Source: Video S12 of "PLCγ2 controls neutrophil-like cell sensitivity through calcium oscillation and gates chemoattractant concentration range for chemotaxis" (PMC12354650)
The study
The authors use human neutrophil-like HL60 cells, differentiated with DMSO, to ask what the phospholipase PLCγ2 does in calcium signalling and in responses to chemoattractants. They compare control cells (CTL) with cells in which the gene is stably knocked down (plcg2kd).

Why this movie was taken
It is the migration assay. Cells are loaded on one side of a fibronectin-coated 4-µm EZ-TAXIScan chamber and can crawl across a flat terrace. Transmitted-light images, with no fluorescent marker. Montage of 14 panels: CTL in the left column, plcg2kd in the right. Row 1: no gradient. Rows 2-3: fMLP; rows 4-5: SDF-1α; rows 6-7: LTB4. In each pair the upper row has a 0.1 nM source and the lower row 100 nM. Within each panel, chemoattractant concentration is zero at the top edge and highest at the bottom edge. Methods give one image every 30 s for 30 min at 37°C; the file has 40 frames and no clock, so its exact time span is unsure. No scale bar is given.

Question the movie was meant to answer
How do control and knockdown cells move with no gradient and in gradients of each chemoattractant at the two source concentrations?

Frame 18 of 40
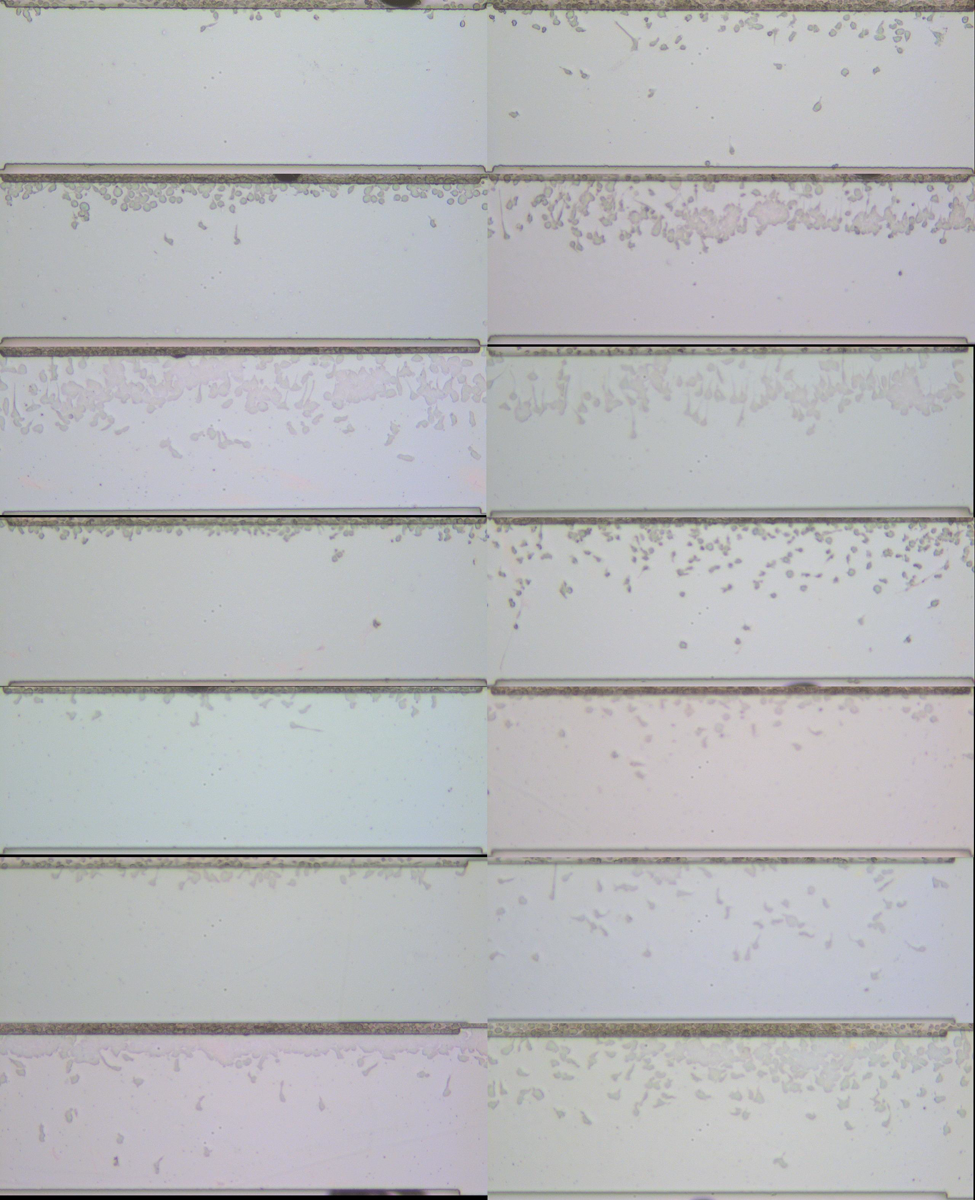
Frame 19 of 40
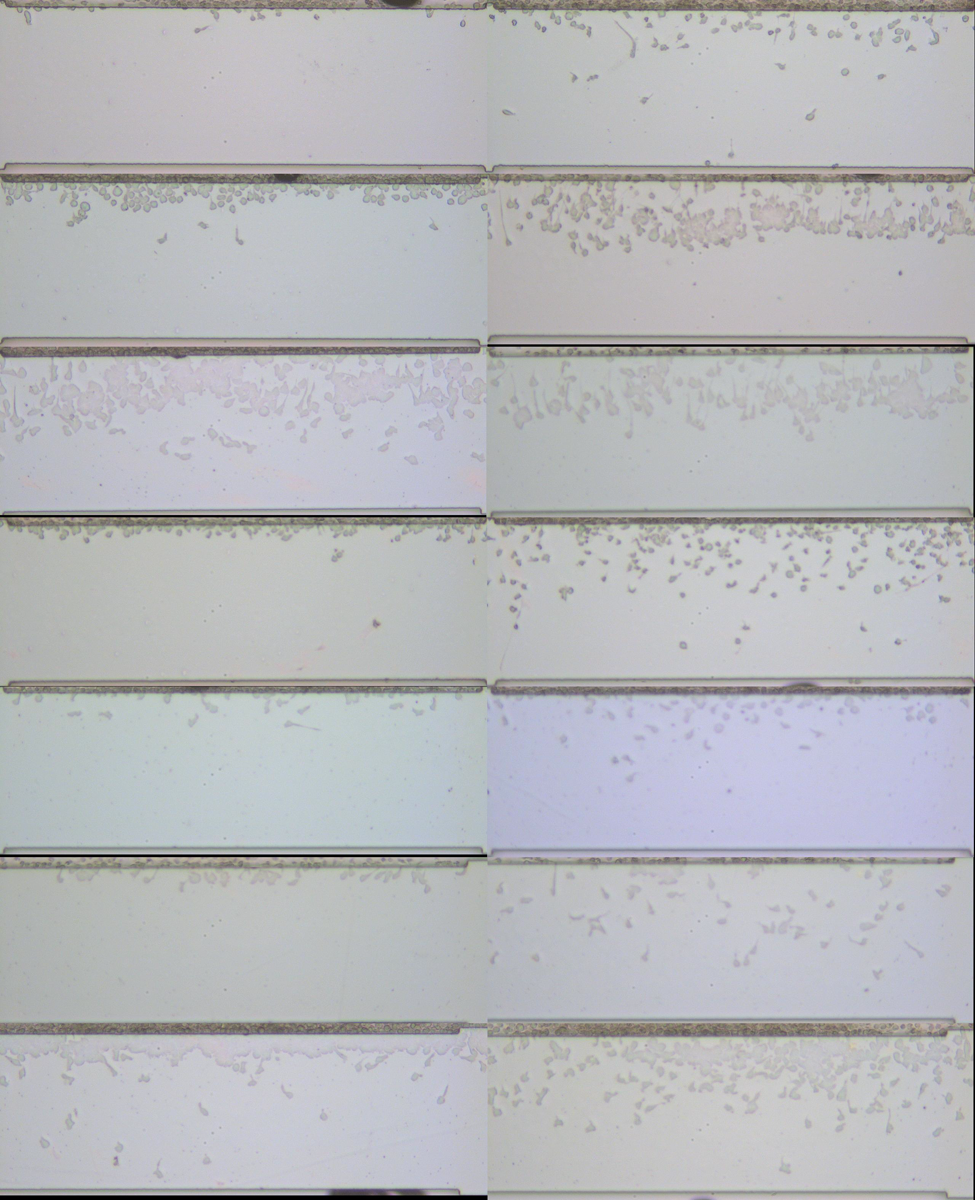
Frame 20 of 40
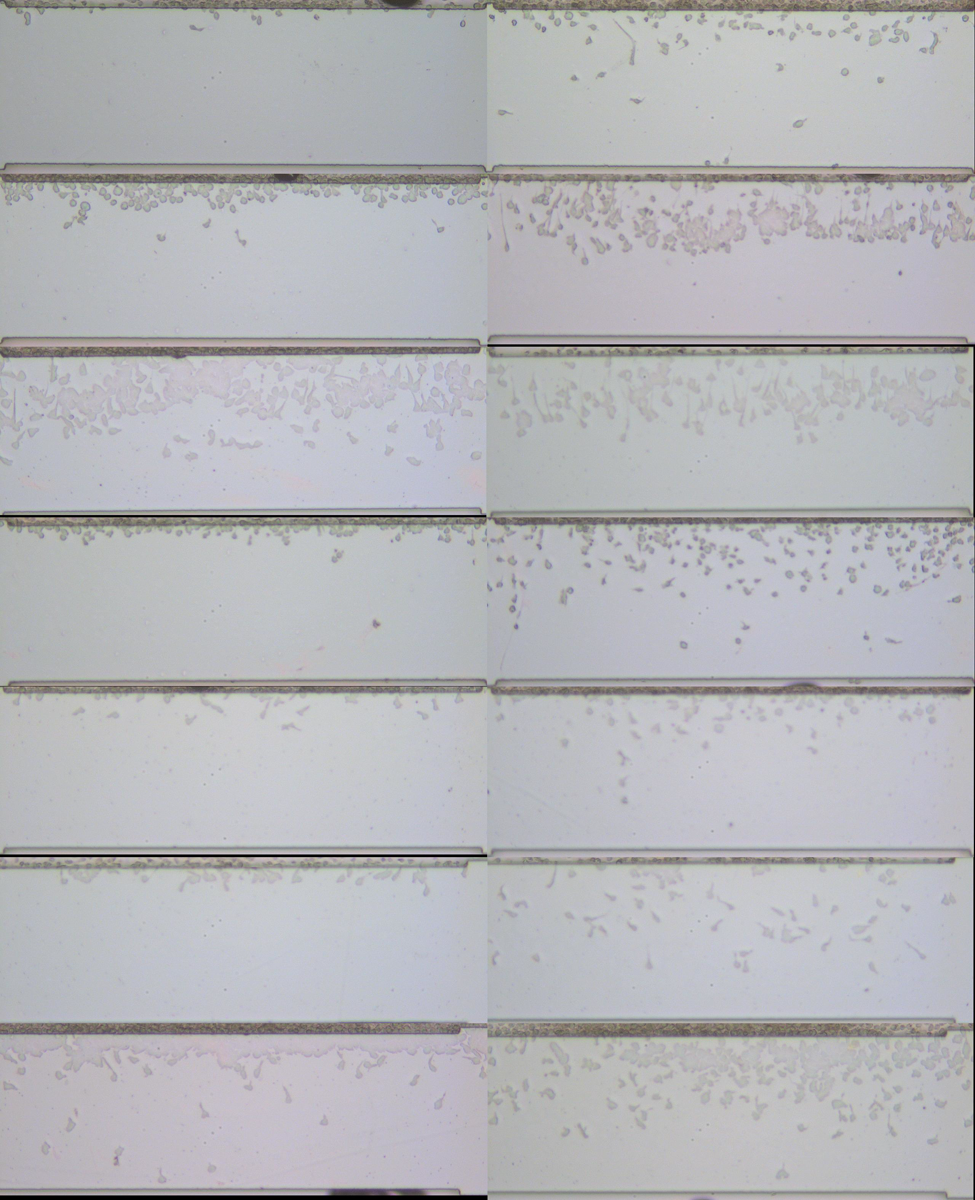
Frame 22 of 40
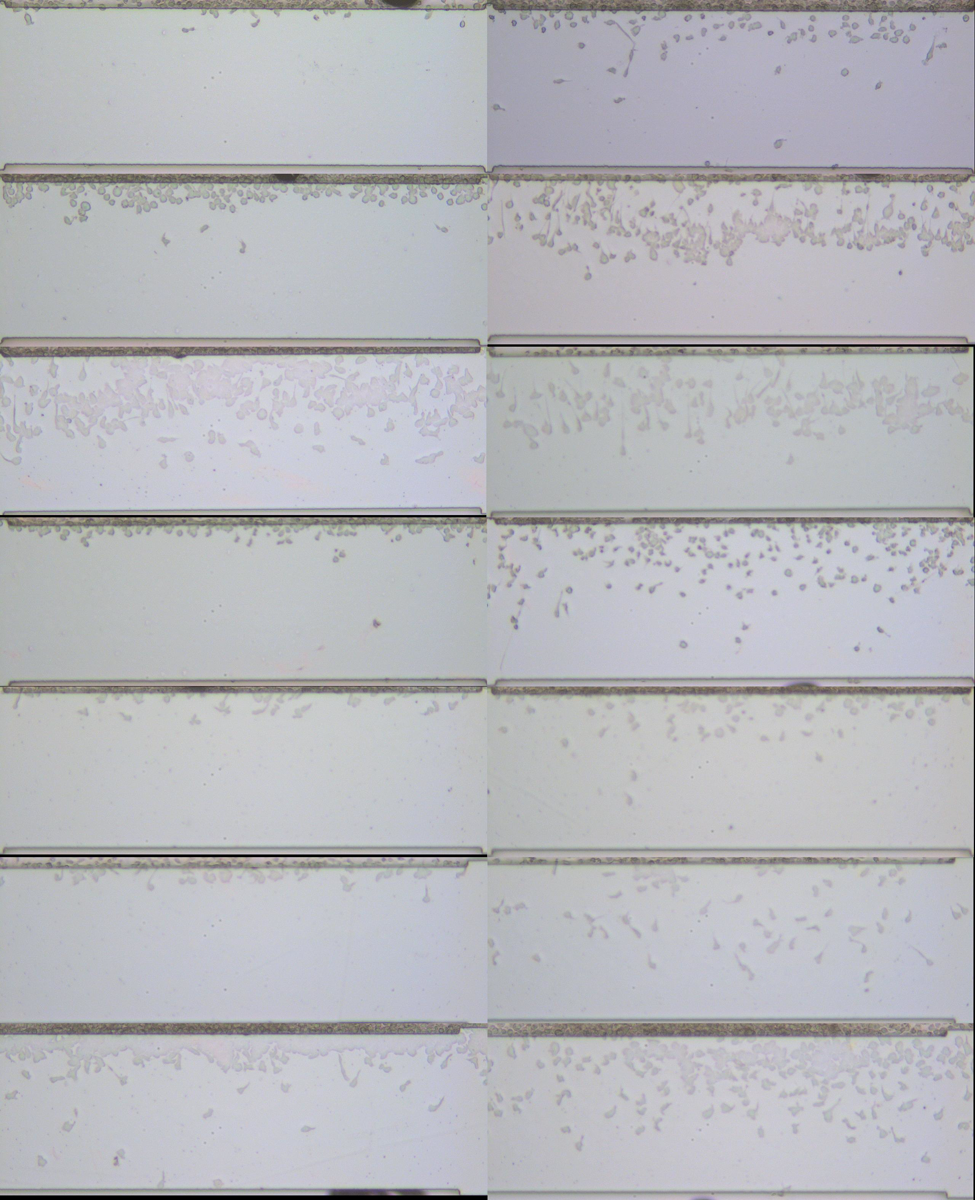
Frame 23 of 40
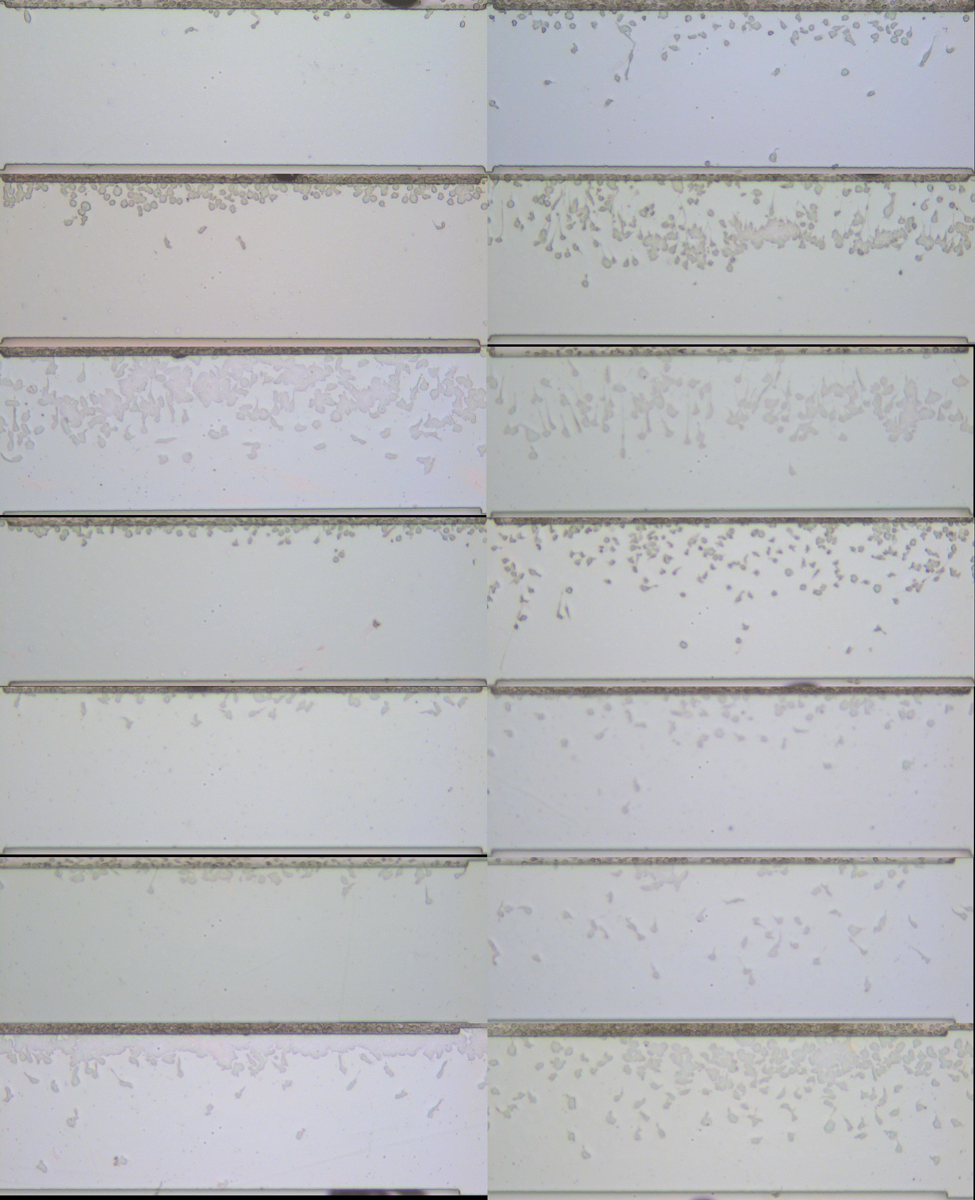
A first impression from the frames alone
Control leaders stall at a common depth that knockdown cells pass. Seen: control leaders reach roughly two-thirds of the way across by about frames 18-22. The leading margin then gains little through frame 40, although cells keep changing shape and the bulk behind catches up. Knockdown cells start later but cross this depth and collect near the source. Known: high ligand saturates and desensitizes FPR1. Inference: controls may meet a concentration-dependent stop or loss of steering, perhaps calcium-dependent, that PLCγ2 depletion weakens. Local fMLP degradation, LTB4 signals from the crowd behind, or an uneven gradient could also cause it.

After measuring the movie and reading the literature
Control cells lose their way near the source
In one chamber with a strong fMLP gradient, 16 of 23 tracked stretches of leading control cells deep in the gradient made little headway toward the source, against 3 of 32 in the one chamber of cells lacking most of their PLCγ2; receptor saturation is a likely reason, but the cause was not tested.

What could not be tested comes first. There is one chamber per genotype, the gradient was not imaged, no source dose lies between 0.1 and 100 nM, and no rescue was filmed. So the movie shows a difference between two chambers, not its cause.

The difference itself is clear. The first reader saw control leaders in 100 nM fMLP stall about two-thirds of the way across, at a depth knockdown cells passed. The sparse control edge moves 0.027 of the terrace per frame up to frame 20 and 0.008 after it; the knockdown edge keeps 0.022-0.023. Beyond depth 0.58, 16 of 23 control tracks have a forward index below 0.3, against 3 of 32 knockdown tracks. Seven control tracks still steer well. Looser or tighter linking gives the same medians.

"Stall" is mostly the wrong word. Control cells deep in the gradient still move at about 4 px per frame, with little of it forward. The first leader shows this: straight down until about frame 12, then wandering at almost the same depth, far ahead of its neighbours. The boundary is broad, and the dense crowd behind hardly slows.

Receptor saturation and desensitization is the leading explanation. A published model predicts steering far from the source and random orientation close to it. But several measurements do not favour it. Depth, time and distance ahead of the crowd could not be separated. Knockdown cells in 0.1 nM LTB4 also steer less well at depth, where saturation is not expected. Knockdown stragglers in 100 nM fMLP lose direction with time. Control cells in 100 nM LTB4 show no fall. A published simulation still finds good guidance in a 0-300 nM imposed gradient. Consumption of fMLP by the crowd and slow desensitization therefore remain open.

The genotype contrast is the more interesting part and the less secure one. The authors call the two cell types similar at 100 nM, and their pooled 10-minute directionality does not differ significantly. Yet their own track plot draws control tracks ending in tangles and sideways runs, and they cite mouse plcγ2-/- neutrophils as improved at 100 nM fMLP. The contrast sits awkwardly with the idea that more sensitive cells should fail first where attractant is strong. Unequal chambers or gradients would explain it at least as well as PLCγ2.

Verdict: the observation holds, re-described as loss of forward steering in most tracked control front cells of one chamber. Loss of steering near a strong source is a known kind of behaviour. The PLCγ2 link is a lead only.

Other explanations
Percentages overlap, since several may act together.

1. Chamber, gradient or preparation difference (about 45% for the genotype difference). For: one chamber each, no tracer dye, knockdown front starts later (0.18 against 0.28 at frame 6). Against: knockdown also advances without stall in 0.1 nM fMLP, but that does not test the control chamber.

2. Time-dependent desensitization or change in the gradient, rather than depth (about 25%). For: collinear with depth in control; knockdown at 0.15-0.30 also loses FMI with time, 0.84 to 0.31, although stragglers left behind could give that. Against: the first control leader had turned by frame 12-13, while other control cells at 0.15-0.45 still steered in frames 1-17 (FMI 0.75 and 0.53).

3. Crowd breaks down fMLP and carries its own gradient; leaders outrunning it meet saturating ligand (about 25%). For: the dense margin moves 0.014 per frame while leaders wander, as in Tweedy and Insall. Against: trackable control cells inside the margin also steer poorly (0.12, interval -0.10 to 0.33, 16 tracks).

4. LTB4 or another crowd signal pulling leaders back (about 10%). For: some leaders turn upward, which would fit. Against: crossings at 0.70 are balanced (15 down, 14 up), not a net return. No test of the signal exists.

5. True arrest (under 5%). Against: median control speed deep in the gradient is 4.1 px/frame. For: two followed tracks slowed.

6. Tracking or selection artefact (about 5%). Against: stable across linking gates, visible by eye and in the authors' tracks. For: the dense control crowd could not be tracked, whereas spread-out knockdown cells could.

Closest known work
Nearest: PMC3084714 (opened), a model of gradient sensing with desensitizable receptors. Same: orientation far from the source, random orientation near it; without desensitization cells orient almost everywhere. Differs: simulation, no PLCγ2. What is left as new: counting this loss of steering in HL60 cells in one 100 nM fMLP chamber, and its absence in one knockdown chamber.

PMC7066204 (opened): imposed gradients fail above Kd by receptor saturation; cells that degrade attractant carry a steering gradient. Differs: simulation and Dictyostelium; its simulated imposed 0-300 nM gradient over 1 mm still guided cells well, which weakens saturation at 100 nM as a sufficient cause.

PMC12354650 (source, opened): same data; tracks drawn, pattern not stated. It quotes mouse plcγ2-/- neutrophils as better at 100 nM fMLP, the closest genetic precedent; that original paper was not found or opened.

PMC9630474 (opened): cells lacking the Ras inhibitor CAPRI do better in weak and worse in strong gradients. Differs: on its face the opposite sign near the source.

PMC8399494 (opened): drift index of neutrophils lower at 100 and 1000 nM fMLP than at 10 nM. Differs: not resolved by depth.

PMC3897492 (opened): turning in opposing gradients of two attractants. PMC4641950 (opened): nothing relevant under my search words. PMC2596625 not available.

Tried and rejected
First segmentations counted fixed dirt or merged cells and were not used for track or depth numbers; a check had shown near-zero forward motion at 0.75-0.93 in both genotypes in frames 15-26. Regression of forward speed on depth, distance ahead and time: all intervals for depth, distance and time spanned zero in control. Within-cell pairing had only two tracks per genotype (FMI control 0.68 to 0.23 and 0.78 to 0.20, knockdown 0.91 to 0.81 and 0.85 to 0.71): same direction but too few. A loss of steering with depth was looked for in control LTB4 100 nM and not found. Plain arrest was rejected because most tracks keep moving.

